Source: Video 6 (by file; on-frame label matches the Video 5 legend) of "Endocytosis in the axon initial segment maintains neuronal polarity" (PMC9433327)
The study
The authors use the PVD sensory neuron of living C. elegans, which has a highly branched dendrite and a single unbranched axon, to ask how transmembrane proteins are kept in the right compartment. DMA-1 is a transmembrane receptor involved in dendrite branching.

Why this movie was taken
It is one of a dendrite and axon pair filmed in apa-2 loss-of-function animals, which lack function of the clathrin adaptor AP-2, used in endocytosis. Endogenous DMA-1 is tagged with GFP only in the chosen neuron by flippase recombination. Single panel, shown in inverted grey (darker means more GFP). Animals in the study are anaesthetised L4 hermaphrodites imaged by spinning-disk confocal. The printed clock runs from 0 to 120.4 s, about 1.4 s per distinct frame. Scale bar 1 µm.

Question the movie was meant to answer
In an apa-2 mutant, how is DMA-1 distributed along this stretch of neurite, and does the signal change position over time?

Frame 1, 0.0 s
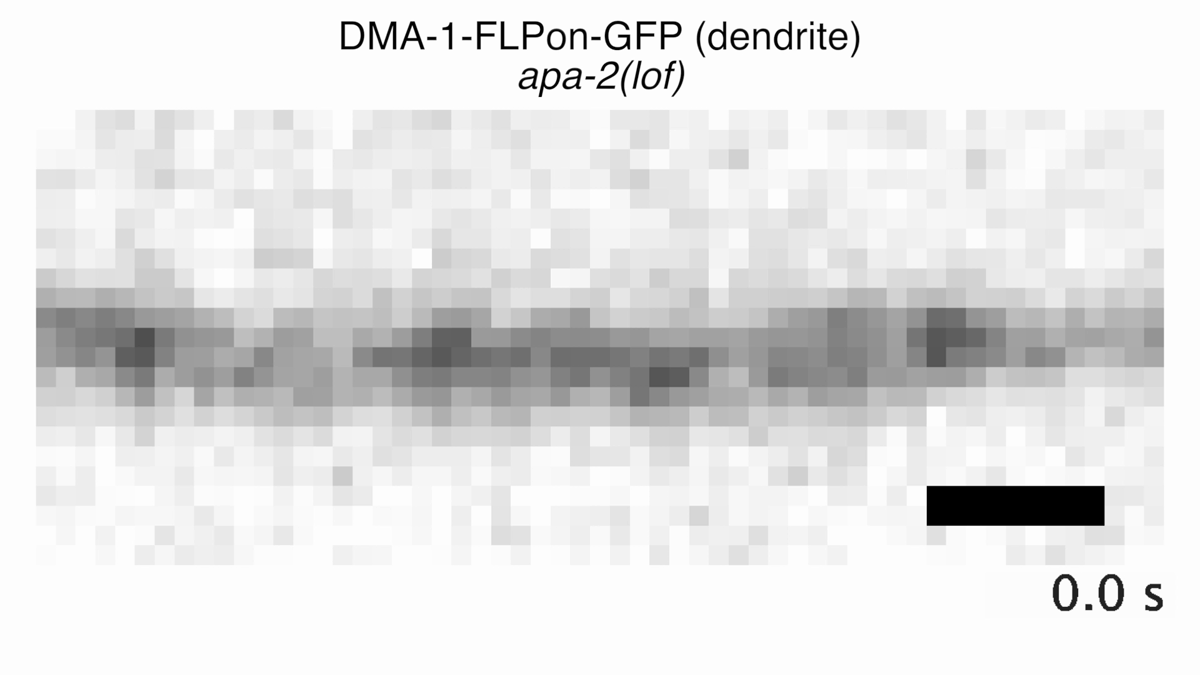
The PVD neuron makes DMA-1, a transmembrane receptor that in other work binds a ligand complex involving the skin-surface proteins SAX-7 and MNR-1 and so drives dendrite branching. The neuron ships DMA-1 in vesicles, inserts it into the plasma membrane and takes some back by endocytosis. Normally AP-2 gathers membrane cargo and clathrin into coated pits; apa-2 encodes its alpha subunit. Without it the remaining half-complex keeps some function (PMC3591783), so these animals should internalise AP-2 cargo poorly rather than not at all. The frame says dendrite, but this is more likely the axon: the study's companion apa-2 recording is printed axon yet shows discrete, travelling vesicles, as the dendrite legend describes, whereas the signal here is diffuse, as the axon legend describes. The printed labels were probably swapped. I will call it the neurite.

At the start, DMA-1-GFP occupies the whole stretch of about 6 µm as a nearly continuous band, with four or so denser patches roughly 1 to 2 µm apart and clear signal between them. The process bends slightly about 70% of the way along. That continuity fits a receptor pool spread along the plasma membrane, as expected if retrieval is impaired, while the patches could be vesicles, membrane clusters or local swellings. The process is too thin here to separate surface from interior, and one frame cannot show movement. If the patches are transport vesicles, some should shift along the neurite; anchored clusters should stay put.

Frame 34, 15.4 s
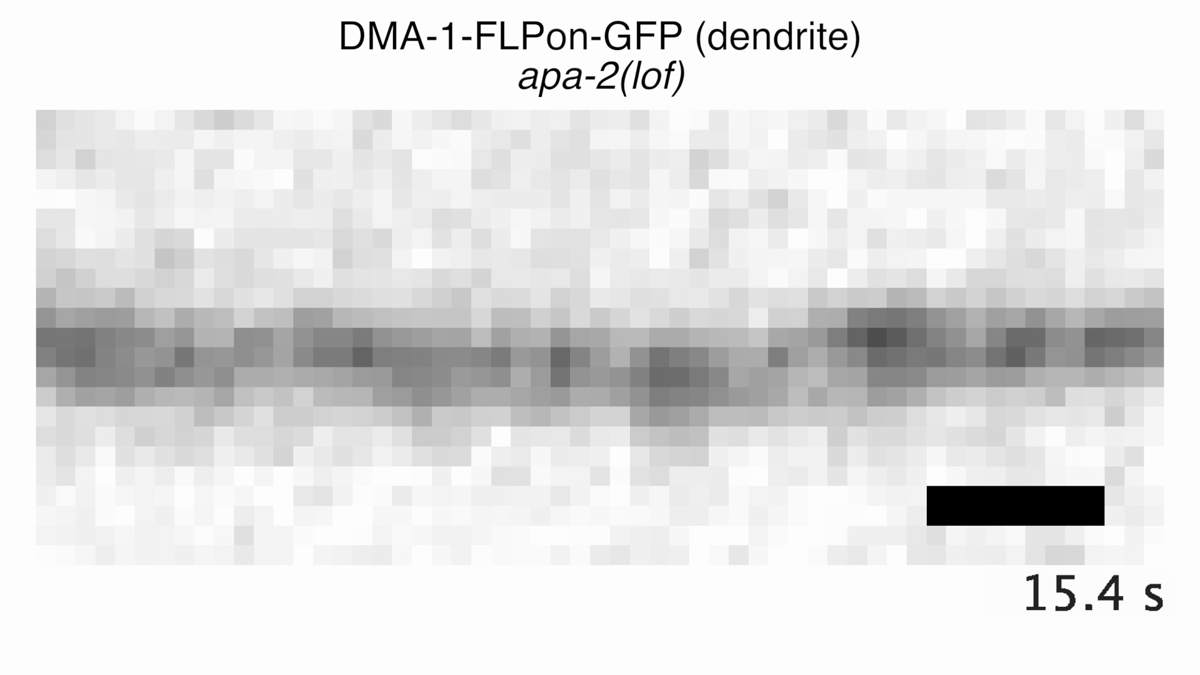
DMA-1 keeps filling the whole neurite, but its individual patches are short-lived: the band persists while the lumps within it rearrange from one observation to the next, 1.4 s apart. A strong concentration just short of mid-stretch at about 7 s has lost most of its contrast by 9.8 s, and a gap near 12.6 s is partly refilled by 15.4 s. No patch can be followed as a steady run in one direction, which argues against motor-driven vesicles as the main source, though faster carriers could be missed. In the study's companion apa-2 recording, taken at the same rate, DMA-1 vesicles stand out as separate puncta and some can be followed over several micrometres.

This corrects my either/or of vesicles versus anchored clusters: most of the pool is probably receptor diffusing laterally in the plasma membrane, with small numbers of molecules and photon noise making the signal lumpy. Membrane proteins commonly diffuse several tenths of a micrometre in a few seconds, fast enough for this. Averaged over the interval, however, receptor is densest in the second tenth of the stretch, near 38% along and just past the bend near 71%, and sparsest near 62%. Local swellings or partial trapping probably shape this steadier pattern under the rapid exchange. Reduced AP-2 retrieval would favour a surface pool, but this movie alone cannot prove it.

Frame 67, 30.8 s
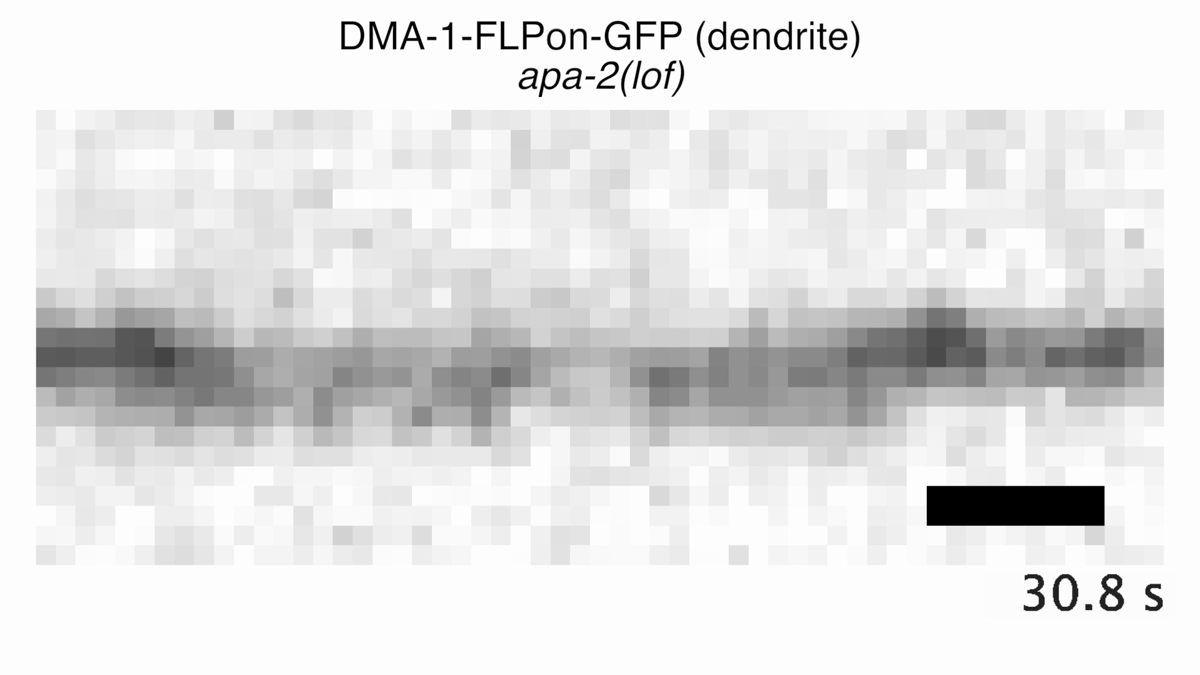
DMA-1 remains spread along the whole neurite while its local density keeps reshuffling, as expected of a receptor diffusing in the plasma membrane. The clearest change is just short of mid-stretch: a dense patch about half a micrometre long stands out at 28.0 s, has lost its contrast by 30.8 s, and a paler gap now lies beside it. Membrane proteins diffusing at around 0.1 µm² per second, a typical value from other work, would spread roughly that far in under 3 s.

Receptor was also dense at this site at 16.8 s and again from 21.0 to 23.8 s, and weaker at 18.2 and 19.6 s. Averaged over the interval, the site near 38% along is again the densest of the stretch, as it was in the first 15 s. Chance and photon noise explain single flickers, but a peak that stays put in the average more likely marks a wider part of the neurite or a place that briefly holds receptor. No patch makes a sustained run, and the band shows no obvious overall loss, so I see no sign of net transport or clearance over 30 s.

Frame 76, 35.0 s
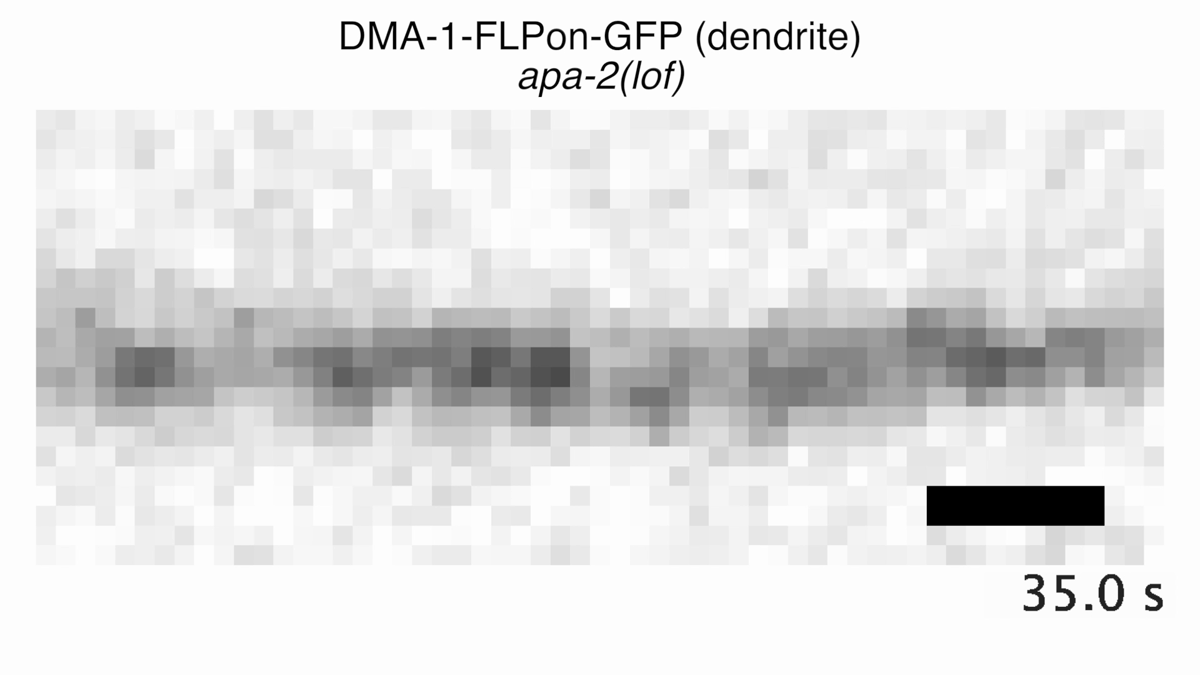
DMA-1 again redistributes within seconds while still filling the neurite. Just short of mid-stretch, where the patch had lost its contrast by 30.8 s, receptor gathers again. A broad dense zone at 32.2 s becomes a compact patch nearer mid-stretch at 33.6 s, then a wider cluster with two or three peaks at 35.0 s. Its centre shifts by roughly 0.7 µm in 2.8 s, which could be read as a slow run, but the patch changes shape and splits at every step. Lateral diffusion can move local density that far, so one carrier is not needed, though a brief run cannot be excluded.

The repeated return of signal here slightly favours a local swelling or brief retention over chance alone. The dense region about 1 µm from one end also stays put throughout, while the opposite end, strongly loaded at 30.8 s, is mostly paler by 35.0 s apart from one small patch. Any trapping at that end is therefore weak or reversible.

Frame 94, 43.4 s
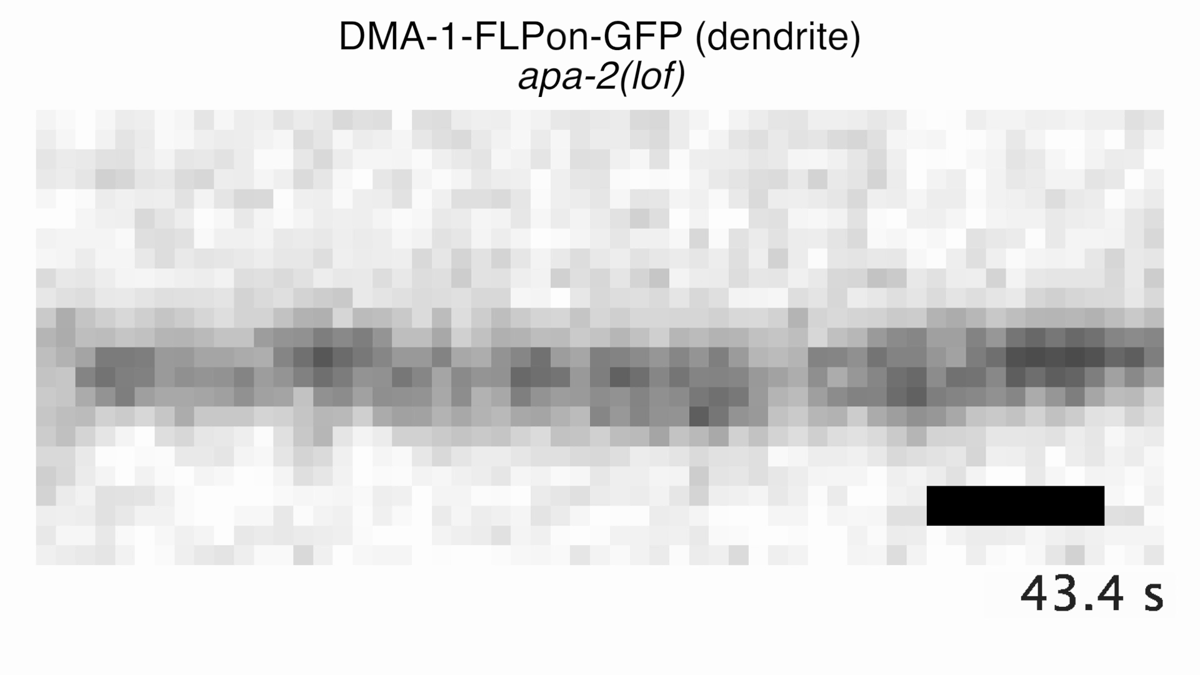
DMA-1 briefly evens out along the neurite and then turns patchy again, as a mobile receptor pool would. At 36.4 s it is dense at a small spot just past mid-stretch and in a compact patch about 1 µm from one end. By 37.8 s the spot has gone and the patch has broadened to roughly 1 µm. By 40.6 s most of the central stretch is unusually even, and by 43.4 s separate peaks have returned, with a pale gap about two thirds of the way along, where receptor was plentiful at 39.2 s. Lateral diffusion at the rate assumed earlier covers about half a micrometre in 1.4 s, so it could account for the spreading, with noise adding to the lumpiness.

I overstated the fixed dense region near that end: it spreads, weakens by 40.6 to 42.0 s, and is densest closer to the end at 43.4 s. Any retention there must be weak. No patch makes a sustained run, and the band shows no clear loss.

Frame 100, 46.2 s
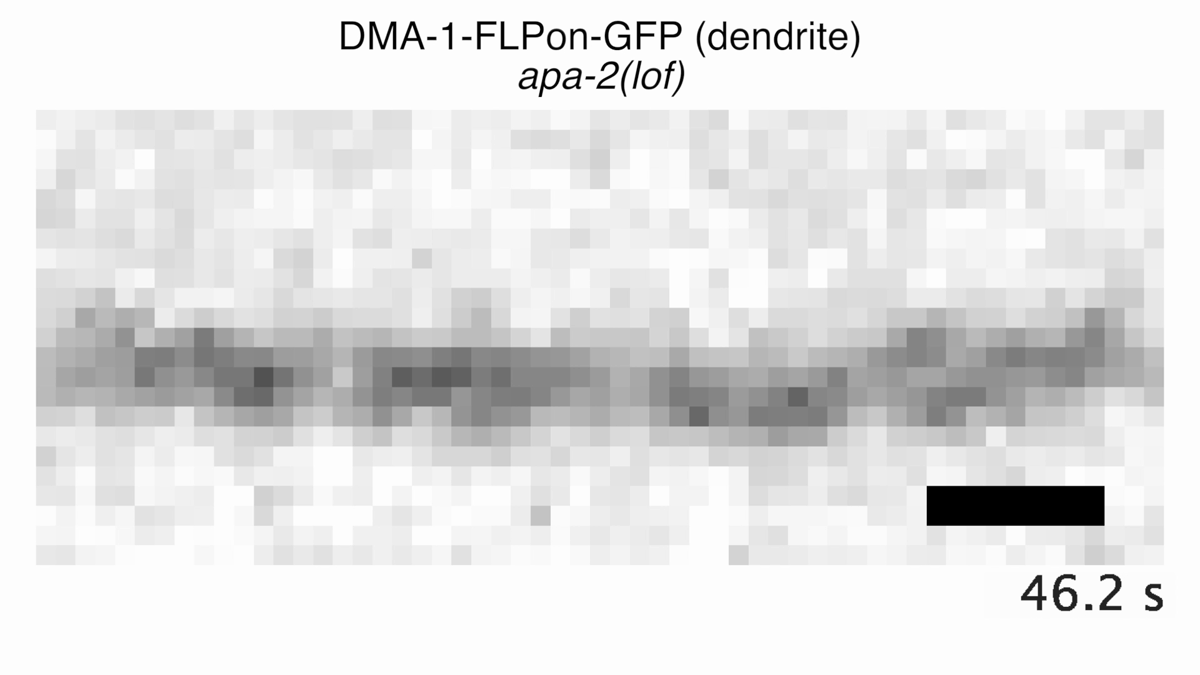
DMA-1 refills gaps along the neurite within one to three seconds, but the process itself now also moves. Its bend lies near 68 to 70% along until 43.4 s and near 82% by 46.2 s, so the whole neurite slides roughly 0.7 µm toward the end beyond the bend, probably through a small movement of the animal. The pale gap about two thirds of the way along at 43.4 s is partly filled at 44.8 s and lies within a dense zone about 1 µm long by 46.2 s; part of this may be a different piece of neurite arriving there. In the first fifth, a stretch thins at 44.8 s, then regains receptor 1.4 s later. Diffusion could close such gaps, but it does not build peaks, so small molecule numbers and photon noise probably add to the contrast.

One peak, about a quarter of the way along at 43.4 s, could be read as moving some 0.5 µm toward mid-stretch by 44.8 s. That is the direction and nearly the distance the process itself slides, so it is not evidence of a carrier. Total signal falls by about 15% between 43.4 and 46.2 s, which the movement, a slight loss of focus or bleaching could cause.

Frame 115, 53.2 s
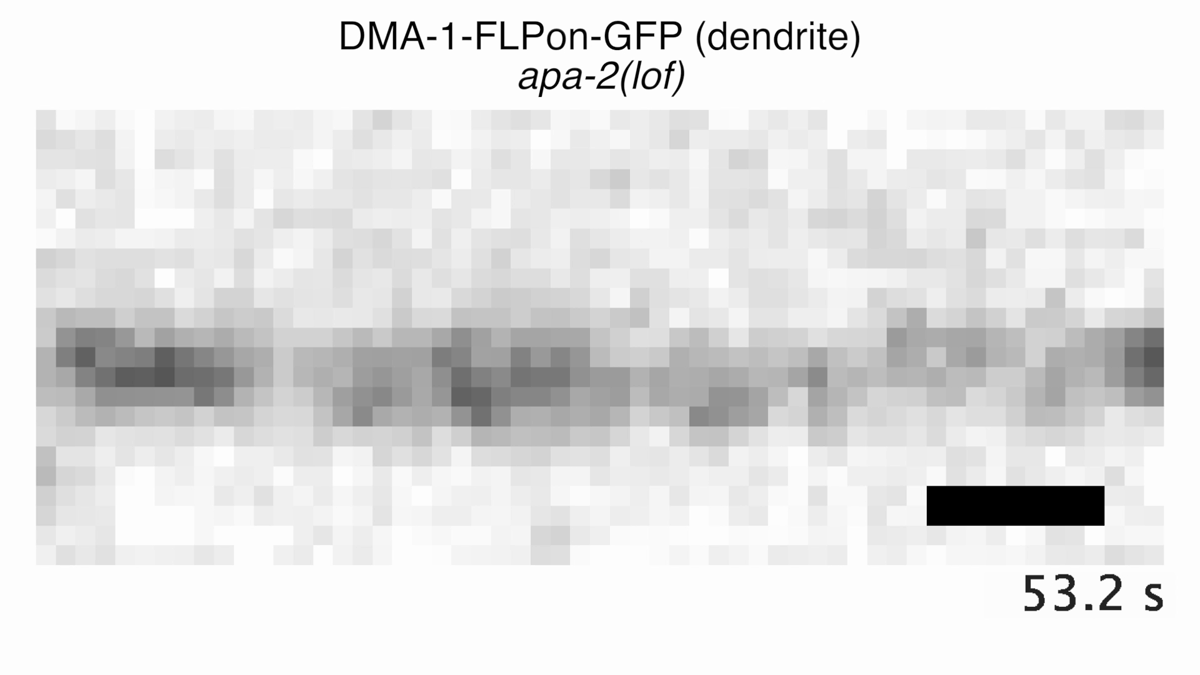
DMA-1 still fills the neurite and keeps reshuffling, but in two places its concentrations now outlast a single observation. In the first fifth of the stretch, a dense zone nearly 1 µm long is present at every time point from 49.0 to 53.2 s, its centre wandering a few tenths of a micrometre. My "short-lived" was therefore too general: a slight swelling or reversible trapping may hold receptor here. Receptor also gathers again just short of mid-stretch by 53.2 s. The process has begun to slide back, its bend shifting by about 0.3 µm toward the first-fifth end between 46.2 and 53.2 s, so positions a few tenths of a micrometre apart are not by themselves evidence that receptor moved.

At the bend, about three quarters of the way along, a strong cluster at 50.4 and 51.8 s is gone by 53.2 s, leaving one of the palest regions, while the nearest end becomes dense. Diffusion at the assumed rate should leave a broadened remnant, so this needs faster mobility, noise or a focus change, or a carrier. At 1 µm/s, a typical motor speed, a vesicle could cross that gap between frames, but nothing links the two signals. Overall signal stays about 15% below its level in the first 43 s, so slight defocus or bleaching is plausible.

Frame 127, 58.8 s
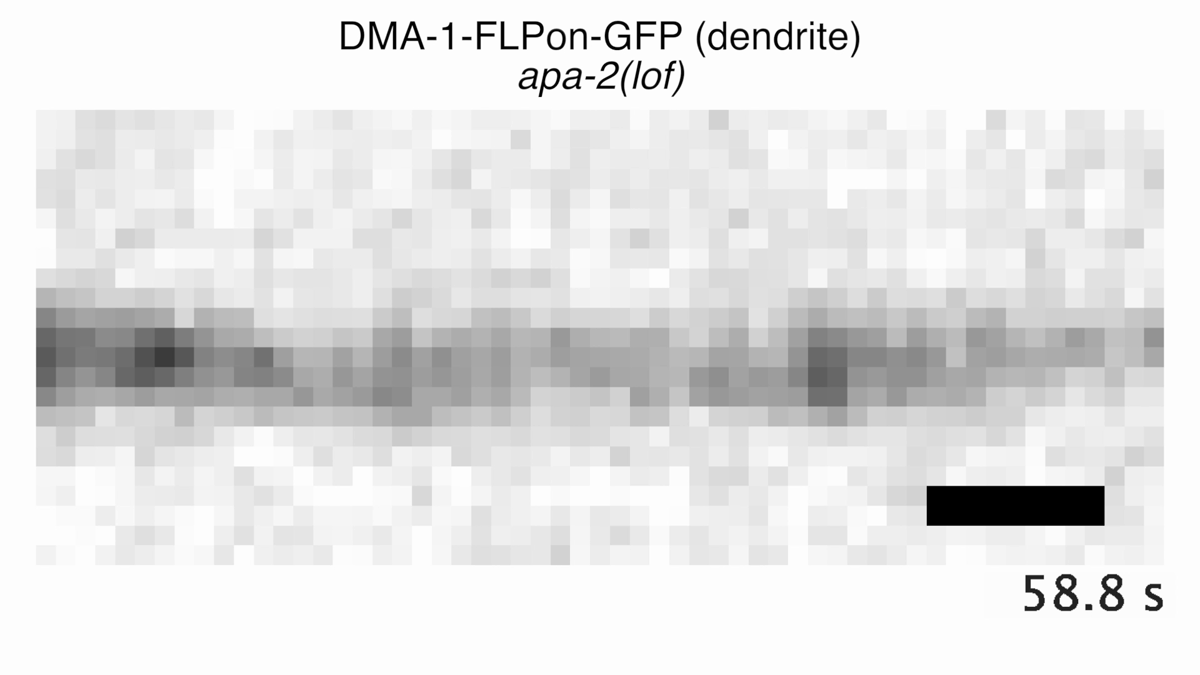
DMA-1 still spreads along the whole neurite, and its favoured sites now travel with the process as it slides. The bend shifts from about 77 to 70% along between 53.2 and 58.8 s, close to 0.5 µm toward the first-fifth end. A weak concentration at the bend follows it, at about 75% at 54.6 s and 73% at 57.4 s, and becomes a compact dense spot at 70% by 58.8 s. Receptor gathers at the bend, therefore, and this is neither a new arrival in a gap nor a run along the neurite. A local swelling, brief trapping, or simply more membrane in the line of view where the process runs obliquely could explain it.

The first fifth holds receptor more persistently than free diffusion in a uniform membrane would predict. It has stayed dense for about 10 s, and by 57.4 s the dense zone extends to the neighbouring end, as expected if it too is being carried that way. At the diffusion rate assumed earlier, a micrometre-scale excess should flatten within several seconds, so a swelling, reversible trapping or better focus is likelier. Just short of mid-stretch, receptor instead forms a broad dense zone through 56.0 s, breaks up by 57.4 s and is fairly even by 58.8 s, as a mobile pool would.

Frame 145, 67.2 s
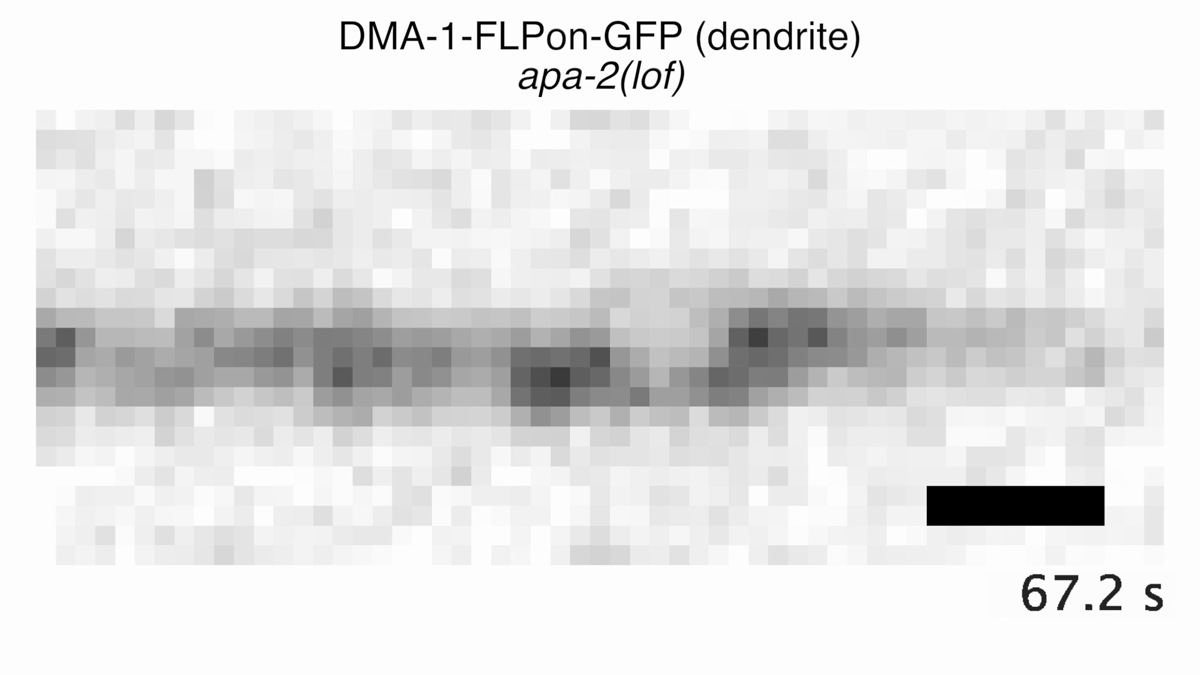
DMA-1 keeps its uneven pattern while the whole process goes on sliding toward the first-fifth end: the bend moves from about 70 to 62% along between 58.8 and 67.2 s, roughly 0.06 µm/s, and dense regions in both halves drift at about the same rate. The drift belongs to the process, not to receptor transport within it; slow movement of the animal is the simplest cause.

This changes how two events read. The dense zone in the first fifth does not simply let its receptor go: it drifts from about 11% along at 58.8 s to about 5% by 65.8 s, and at 67.2 s only the very edge is dense, so it is probably leaving the field. At the other end, receptor is ample at 60.2 and 61.6 s, then pale from 63.0 to 67.2 s, most of all more than about 1 µm beyond the bend. Part of that is a sparser segment being carried into view, though thinning in place or loss of focus may add to it.

Receptor is also dense at the bend at 64.4 and 67.2 s. A cluster about 40% along at 65.8 s may be the one at 46% by 67.2 s, against the slide. It cannot be traced to the patch near 28% at 64.4 s, because that patch is still near 27% at 67.2 s. A similar spot already sat at 45% at 63.0 s, so local reshuffling and noise explain it.

